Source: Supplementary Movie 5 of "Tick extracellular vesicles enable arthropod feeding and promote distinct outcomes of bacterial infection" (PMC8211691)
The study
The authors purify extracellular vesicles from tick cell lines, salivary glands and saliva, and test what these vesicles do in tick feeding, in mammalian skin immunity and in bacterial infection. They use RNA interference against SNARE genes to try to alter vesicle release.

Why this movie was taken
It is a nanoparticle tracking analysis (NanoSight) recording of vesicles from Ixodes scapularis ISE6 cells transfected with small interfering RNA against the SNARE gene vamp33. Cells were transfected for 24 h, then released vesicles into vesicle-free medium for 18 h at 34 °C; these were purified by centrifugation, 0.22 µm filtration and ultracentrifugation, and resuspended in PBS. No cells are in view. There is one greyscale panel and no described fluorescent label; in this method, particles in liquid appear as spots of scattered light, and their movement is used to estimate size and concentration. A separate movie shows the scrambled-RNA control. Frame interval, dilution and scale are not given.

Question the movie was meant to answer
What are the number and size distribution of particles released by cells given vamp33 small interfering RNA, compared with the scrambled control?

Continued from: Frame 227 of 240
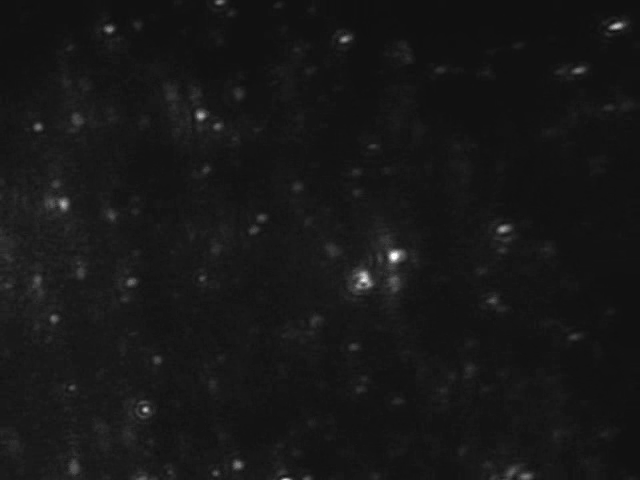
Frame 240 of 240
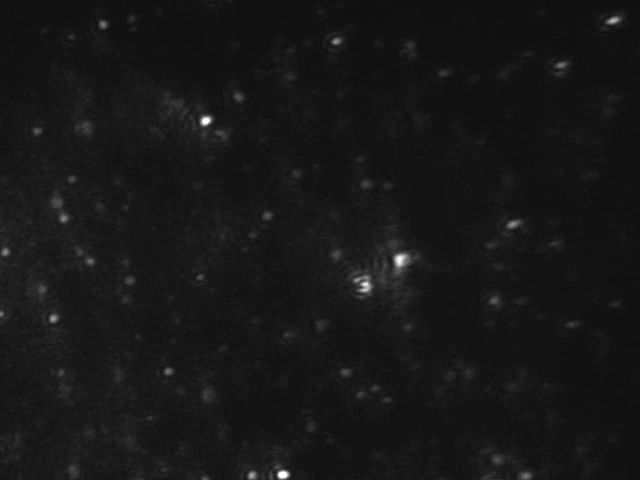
The silenced cells' particles diffuse independently to the end, and the near-touching pair midway to the former bright cluster finally argues against binding. Its members merge into one image at frame 228, split again by 229, part, narrow by 238, and finish about one and a half times further apart than at 227, as two random walks would.

Beside the cluster's lower member, a small particle swings beneath it and back out, so that proximity shows no stable attachment either. The striped scatterer flares from 228, collapses for one frame at 231 and recovers; arcs lie between it and its neighbour, supporting interference between their light. The lower-edge haze returns at 229, confirming that its loss was optical. The ringed particle fades to a trace from 236 onward, probably leaving the focal layer.

Dozens of particles remain, so the treated cells still released material. Whether vamp33 silencing changed the amount or sizes requires tracked diffusion, dilution-corrected counts and the scrambled control.

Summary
Tick cells shed membrane vesicles by fusing multivesicular bodies with the plasma membrane or by budding directly from it; a later tick study describes Vamp33 as a SNARE important for exosome release (PMC10854084). Release was over before recording, so the movie shows purified particles in Brownian motion. About a hundred spots are detectable per frame from 1 to 240, many faint and a few very bright. Smaller particles diffuse faster, which is how motion reports size.

Particles exchanged continually with the focal layer, so their appearance or loss was not release or destruction. The two bright cluster members and the central striped scatterer persisted but flickered reversibly, often within one or two frames, probably through interference. Pairs that touched usually separated: near the lower edge around 104, above the striped scatterer at 141 and again at 149–160, just below the cluster at 185–187, between cluster and striped scatterer at 187–191, and midway between them at 228–229. None showed clear fusion.

There is no measurable bulk drift: the average step over all tracked particles is zero within error. The displacements of the slow bright particles are no larger than their own random walks would give, so diffusion alone explains the motion.

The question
The movie answers this only in part. It shows that cells given vamp33 small interfering RNA still yielded particles, with a steady count throughout (about 97 ± 9 spots per frame at one fixed detection setting). Most particles that could be followed diffuse at a similar rate whether faint or bright; the brightest are only about a fifth slower on average. The two cluster members and the striped scatterer diffuse roughly three times more slowly, so they are probably about three times larger than typical.

The scrambled-control movie shows about twice as many spots at that setting (204), with similar diffusion, which would fit reduced release after silencing. That is not proof. The movies of other ISE6 cells without gene silencing range from 70 to 242 spots (the synaptobrevin 2 scrambled control gives 117), backgrounds differ, and dilution and camera settings are not given. Such settings affect measured concentration and do not transfer between differing instruments (PMC3760643). Without dilution, cell numbers, replicates and proof of silencing, I cannot say whether release fell, and without frame interval and scale I cannot give sizes. That the particles are vesicles is also assumed here.

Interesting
First, a few bright scatterers that diffuse about three times more slowly than the rest persist although the sample passed a 0.22 µm filter. They may be clumps formed afterwards during ultracentrifugation, or large or deformable vesicles. I am moderately confident they are large or aggregated. Refiltering, gentler purification and cryo-electron microscopy would test this.

Second, close encounters rarely, if ever, led to lasting binding, suggesting that the vesicles resist clumping in PBS. Confidence is low to moderate, because many contacts were probably overlaps at different depths; the jointly moving pair at 218–223 remains open. Mixing two separately labelled preparations and counting double-labelled particles over time would test it.

Third, brightness hardly predicts mobility here, although scattering should rise with about the sixth power of diameter for small vesicles (PMC3280380). Position in the light sheet and interference probably blur that relation, and particles could also differ in content, as exosomes, microvesicles or protein aggregates might. If so, vamp33 loss could alter composition without altering total count. This is a guess. Density fractionation, detergent sensitivity and vesicle-marker staining, compared with the scrambled control, would test it.

